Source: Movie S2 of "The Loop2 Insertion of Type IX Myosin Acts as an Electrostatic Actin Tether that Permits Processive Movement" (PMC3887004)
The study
The authors purify the head (motor domain) of Caenorhabditis elegans myosin IX, a single-headed myosin, from insect Sf9 cells, and use cell-free assays to test how it and deletion constructs interact with actin filaments.

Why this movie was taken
Size exclusion chromatography split the purified wild-type head into a monomeric and a multimeric population, and each was tested separately in the filament gliding assay. This file is the monomeric fraction, used at 20 nM. Biotinated heads are attached through streptavidin to the coverslip; actin filaments (rabbit muscle) labelled with TRITC-phalloidin are added, then 2 mM ATP with methylcellulose. KCl is about 30 mM. Only the actin is fluorescent (white on grey); the myosin is not visible. Single panel, TIRF-objective microscope, room temperature. The printed clock runs from 0 to 5 min, apparently about 10 s between distinct images; some frames are repeats. Scale bar 10 µm.

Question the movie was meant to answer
How do actin filaments behave on a surface coated with the monomeric fraction, and do they bind, move or stay put?

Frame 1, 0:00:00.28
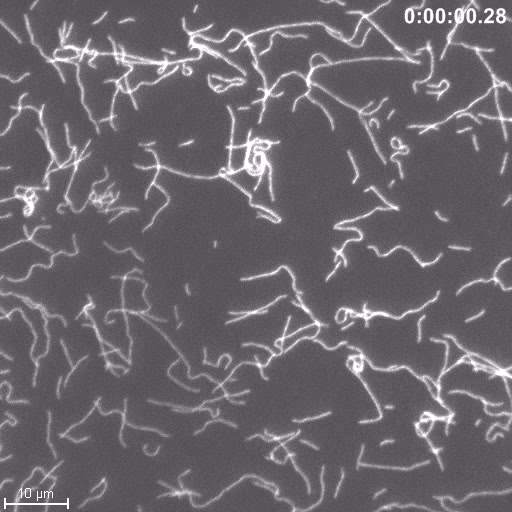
Each surface-bound motor here is a single myosin IX head: an ATPase that should bind actin, swing its lever, and let go when it binds fresh ATP. In a two-headed processive myosin, one head can hold the track while the other steps. A lone head needs another way to stay attached, and in class IX myosins a long insertion in loop 2 of the motor domain is thought to act as an actin tether. With the heads fixed to the coverslip through biotin and streptavidin, productive strokes should push filaments along lengthwise. Without them, filaments would stay bound in place, or drift and detach. Using the monomeric fraction tests whether individual heads can do this without preformed multimers.

Actin is already well captured: filaments from about 1 µm to well over 10 µm lie in sharp focus against the surface. Many are kinked, hairpinned or coiled, shapes a relaxed filament would not hold, so they are probably pinned at several points, although methylcellulose also confines them. Filaments meet at branch-like junctions and bright tangles, which are overlaps or bundles, perhaps linked by heads or crowded together by methylcellulose. These bends could come from landing or from earlier motor pushing; one frame cannot show movement.

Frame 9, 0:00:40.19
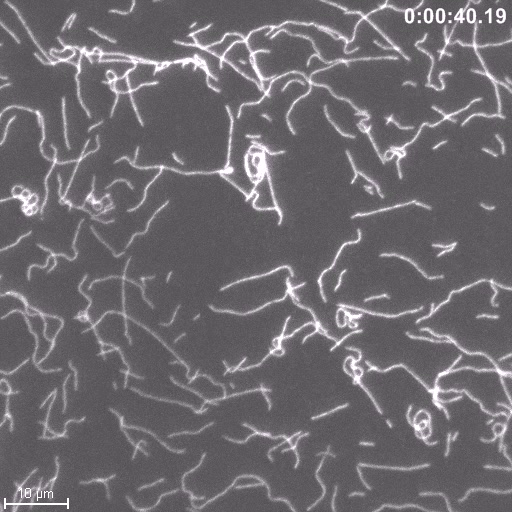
The lone heads are pushing actin: over 40 s many filaments slide lengthwise and stay in focus on the surface. One filament of about 6 µm, lying alone, advances roughly 3 µm along its own axis, going the same way at each 10 s step, or about 0.07 µm/s; isolated filaments across the field typically make about 0.09 µm/s. Neighbouring filaments move in different directions, which argues against flow or stage drift, and steady one-way progress argues against thermal sliding under methylcellulose. Each filament probably follows its own polarity across randomly oriented heads.

A hooked tail is drawn around its bend toward a coil, as expected when a trailing end follows its leading part. Another looped filament tightens into a compact spiral, probably because its front is deflected or held while heads behind keep pushing. Motor activity can therefore make such bends, so static pinning need not explain those in the first frame. Not all actin responds: some filaments in junctions barely move, and two lying outside the tangles, about 5 and 11 µm long, hold their places. Crossings may restrain the first kind, but the second are more likely pinned by inactive heads, which obstruct sliding in other myosin preparations (PMC6494787). The zigzag chain separates into two pieces, by breakage or by overlapping filaments sliding apart.

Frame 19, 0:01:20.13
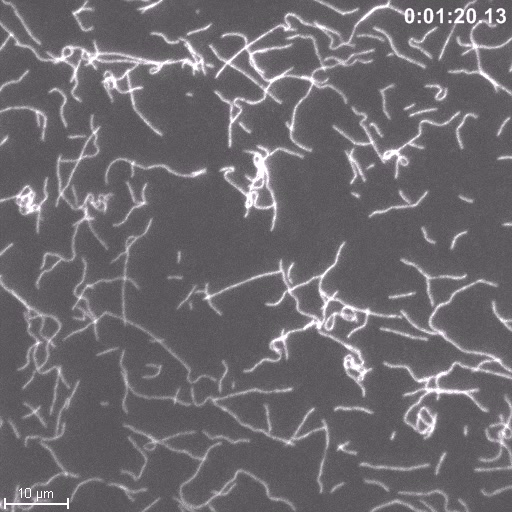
The heads keep up steady gliding: the lone 6 µm filament advances another 3.6 µm or so, about 0.09 µm/s, a little above my earlier rough figure. A neighbour of about 3.5 µm covers roughly 4 µm in the same 40 s without leaving the surface. Similar speeds at different lengths suggest that velocity is set by the heads' stroke cycle, and that even the shorter filament probably has enough heads to stay tethered. This doesn't show that one head alone is processive.

One bent filament slides through its kink while the kink stays in place on the surface, so heads are guiding the tail along the path its front took. That also rules out drift. A right-angled junction comes apart between 50 and 70 s: its two arms withdraw one after the other, each along its own axis and so at right angles, the first by about 3.5 µm over the interval. It was therefore probably a crossing or weak contact. Elsewhere, a straight tail is drawn into its tangle and an open loop collapses into a tight knot, consistent with pushing behind an obstructed front.

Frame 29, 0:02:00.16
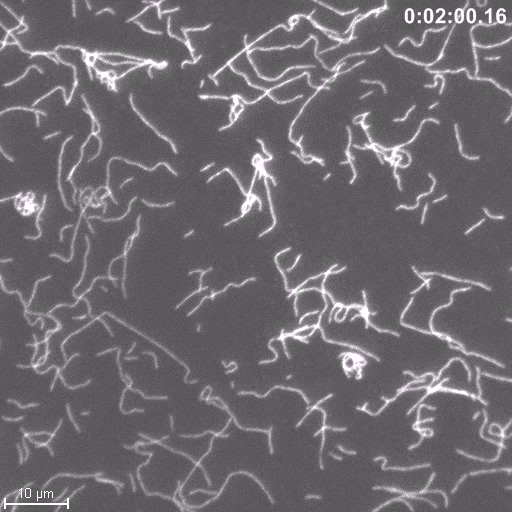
The heads keep pushing at an undiminished rate, so ATP is still ample, and their sliding now visibly rearranges the network. The long filament bridging the two central clusters withdraws from one and slides past its junction in the other: both ends move the same way at about 0.1 µm/s, so it translates. Its rear covers about 4.4 µm and its front about 3.6 µm, and it turns wavy between them, probably because the front meets more resistance. A filament hanging from an upper tangle also pulls free and advances about 3.5 µm. Such junctions cannot be strong permanent crosslinks; most are probably crossings that motor force can overcome. The 11 µm filament that had stayed put starts to fold from about 1:30, its rear creeping forward roughly 2 µm while its front end does not advance, as expected if active heads push toward a pinned front.

Knots go both ways. Below the right-hand cluster, the protruding tail of one coil is drawn in over the first 20 s, leaving a ring still compact at 2:00. Nearby, another closed coil loosens into a winding chain, mostly in the last 20 s. Probably its filament finds a way out or breaks; the frames can't distinguish these. Coiling is therefore not always a dead end. It follows from how the front is steered or blocked.

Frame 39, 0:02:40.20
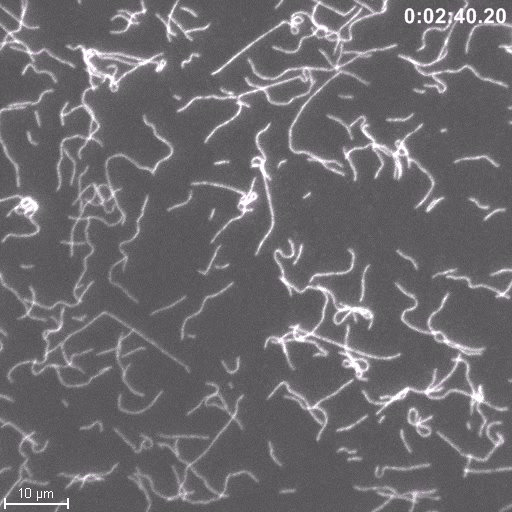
The heads keep gliding actin at about 0.1 µm/s, and the direction appears to depend on each filament's own polarity. In the right-hand network, two filaments lie side by side along part of their length. One is drawn down into the shared stretch by about 4 µm, while its partner's upper end advances the other way by about 2 µm in the last 20 s. Opposite travel within one pair is what antiparallel actin on randomly oriented heads would give, and no flow could produce it.

The compact ring left at 2:00 proves temporary: it loosens from about 2:10 and is an open set of loops by 2:40, while a neighbouring filament's tip passes it, advancing about 3.4 µm. The looped knot near the top centre also gives way to straighter filaments. Escape of a leading end, or breakage, could explain either. Elsewhere, a coil separates from the lower-right network but stays looped, so its filament probably remains trapped by its own path.

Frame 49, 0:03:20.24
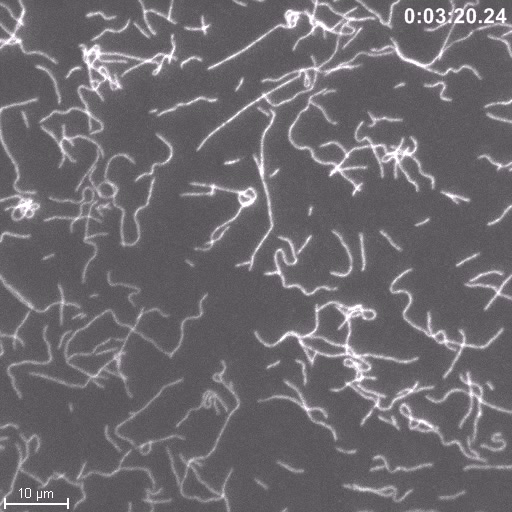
The heads' pushing continues without slowing and is now taking apart much of the network. Between the central and right-hand clusters, a J-shaped filament slides about 4 µm through its own bend, and its straight neighbour advances about 5 µm, or 0.1 to 0.13 µm/s. Neither leaves the surface. In other class IX myosins, ATP hydrolysis is slow and the ATP-bound head keeps unusual affinity for actin, which could help hold filaments between strokes, although methylcellulose also helps.

At the right, one arm linking two clusters pulls free of the lower one by about 3:00 and keeps sliding away. The branch above the centre also resolves: one filament leaves as a free piece, its tip advancing about 4.5 µm, while another runs on as a long, smooth filament. These were probably crossings.

The detached coil stretches from about 2:50 into a chain of loops, just as the end of a neighbouring filament glides up to its edge and then overlaps it. The coil's own loops do not come undone by 3:20, so its filament is probably still trapped, and much of the chain's apparent length belongs to the neighbour.

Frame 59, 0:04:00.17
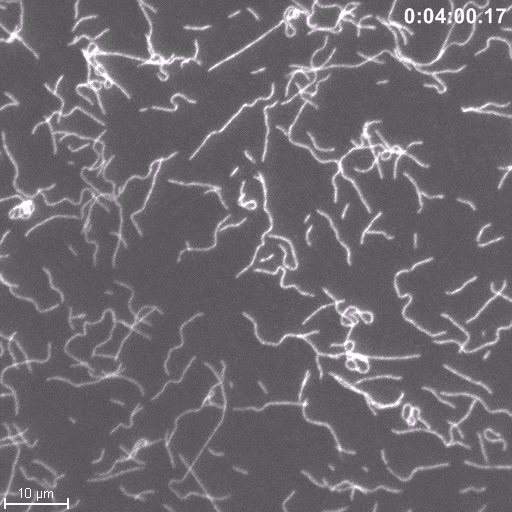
The lone heads keep sliding actin at about 0.1 µm/s, now both making contacts and undoing them. The J-shaped filament advances a further 4 µm, drawing its hook out almost straight, while its short neighbour meets an oblique filament at about 3:40 and forms a fresh branch-like junction. That supports reading such junctions as crossings.

The central ring sheds its arms and is an isolated hook by 3:40, which then begins to unwind. The long filament below the top cluster parts into two pieces after 3:50, probably overlapping filaments sliding apart, though breakage is possible. At lower right, the polygon opens and the network splits into smaller pieces, leaving tight loops behind.

Not all actin moves freely. The long filament descending from the upper cluster turns wavy while its tip gains only about 2 µm, probably buckling because rear heads push faster than its front advances. The straight arm of the top knot keeps its tip in place, perhaps held by inactive heads.

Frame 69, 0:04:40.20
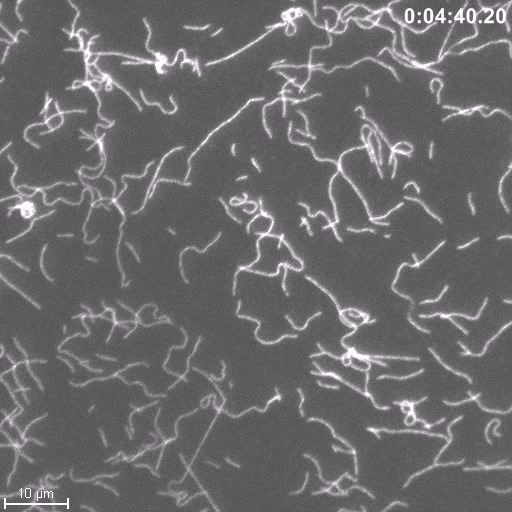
The lone heads still glide actin at about 0.1 µm/s, and the coils show why outcomes differ. In the upper knot of the stacked pair at lower right, several small loops merge into one open ring while a free end advances steadily outward by about 3.4 µm. A front with a clear path probably lets heads pull the slack out. The central hook, which had begun to unwind, instead curls into two loops, so that escape was incomplete.

The T-junction below the centre resolves into three filaments by 4:20. Its horizontal arm slides about 4 µm away and turns wavy as its front reaches a long diagonal filament, probably buckling against it. Farther right, a short filament travels about 3 µm and stops against a long one, making a new branch.

The straight arm beside the lower knot glided outward until about 3:20 but has kept its tip fixed since, so gliding still isn't universal; inactive heads or the knot may hold it.

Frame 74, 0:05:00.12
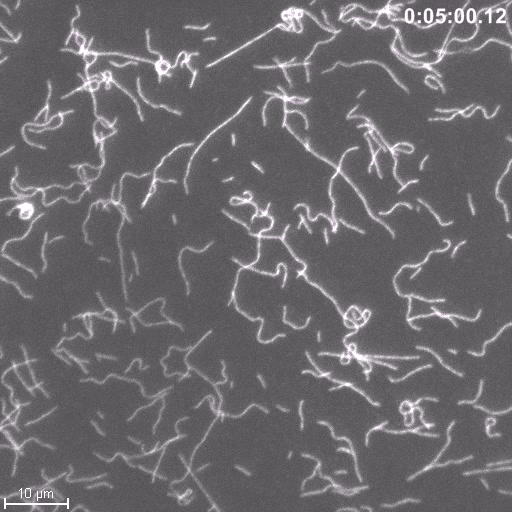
The lone heads are still gliding actin at about 0.1 µm/s at five minutes, with no sign of ATP running short or filaments leaving the surface in bulk. The long diagonal filament right of the centre advances about 2.3 µm, and its bent rear is drawn nearly straight. The arm that met it near its front becomes a separate filament by 5:00, so that junction was another crossing. The long filament left of the central clusters shifts about 2 µm and loses the hooks at both ends.

The upper knot of the stacked pair did not keep its opening: its ring gathers into small loops after 4:50, about when its outgoing end reaches the polygon. The blocked front probably lets slack build up again. The top knot's straight arm remains in place.

So the monomeric fraction binds and moves most filaments. Many heads share each filament, so the assay shows motility without preformed multimers, not single-head processivity.

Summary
Surface-attached myosin IX heads use ATP to bind actin, stroke and release, so together they push filaments lengthwise. At 0:00 the actin was already captured, much of it in bends, coils and junctions. By 0:40 separate filaments were sliding one way along their own axes. Isolated filaments kept a median of about 0.09 µm/s to 5:00 (middle half 0.07–0.11 µm/s), with no sign of ATP depletion or bulk detachment. At 1:20 a filament slid through a stationary kink. By 2:40 paired filaments were moving in opposite directions, which fits polarity-set gliding on randomly oriented heads and excludes flow. From about 0:50 onward sliding pulled many junctions apart, so most were crossings rather than firm crosslinks, while new contacts formed, as near 3:40. Coils tightened, opened or curled again, probably according to whether the front was blocked. A minority of filaments stayed put: about 6% of tracked 10 s steps were below 0.03 µm/s, an 11 µm filament kept its front end in place for about three minutes, and the arm beside the lower knot stopped at about 3:20.

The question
Filaments bind to the surface, and most move, gliding smoothly and steadily while a few remain fixed or stall in tangles. The movie answers this clearly. The best evidence is the lone filament advancing between 0:00 and 1:20, the opposite travel near 2:40, and continued gliding to 5:00. The companion movie of the multimeric fraction at the same 20 nM shows almost no actin on the surface throughout, so in these two fields only the monomeric fraction captures and moves filaments; one field cannot say why the multimers fail. The movie only partly answers what a single head can do: many heads probably share each filament, streptavidin can hold several biotinylated heads close together, and methylcellulose limits diffusion away. The myosin is unseen, so the heads' state on the surface is inferred from the preparation.

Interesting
First, coiling is often reversible, but the dense knot at the left edge lasts from 0:00 to 5:00 and ends more compact. Its front may be trapped by its own loops or by inactive heads. The persistence is clear, the cause a guess; labelling filament ends and varying the fraction of inactive heads would test it.

Second, isolated filaments from about 1 to 15 µm glide at nearly the same speed, which could mean that the stroke cycle limits velocity and few heads suffice to keep contact. I am confident of the similar speeds, less so of the cause. In the companion movie of purified head not described as fractionated, at 200 nM, tracked filaments average only about 0.03 µm/s and nearly half of the steps are almost still. Denser heads, multimers or more inactive heads could act as a brake. Tracking speed at several densities of each fraction, with less methylcellulose, would separate these.

Third, pinned filaments behave differently. The 11 µm filament folded from about 1:30 as its rear was pushed toward its fixed front, then its front moved off after about 3:20, as if a hold had given way. The top knot's arm stays nearly straight without sliding lengthwise from 2:40 to 5:00, yet its free tip swings sideways by more than a micrometre, so the tip itself is probably not firmly anchored; heads along the arm or the knot may hold it. I am unsure; laser-cutting the arm and watching for recoil or release, with polarity-marked actin, could distinguish these.

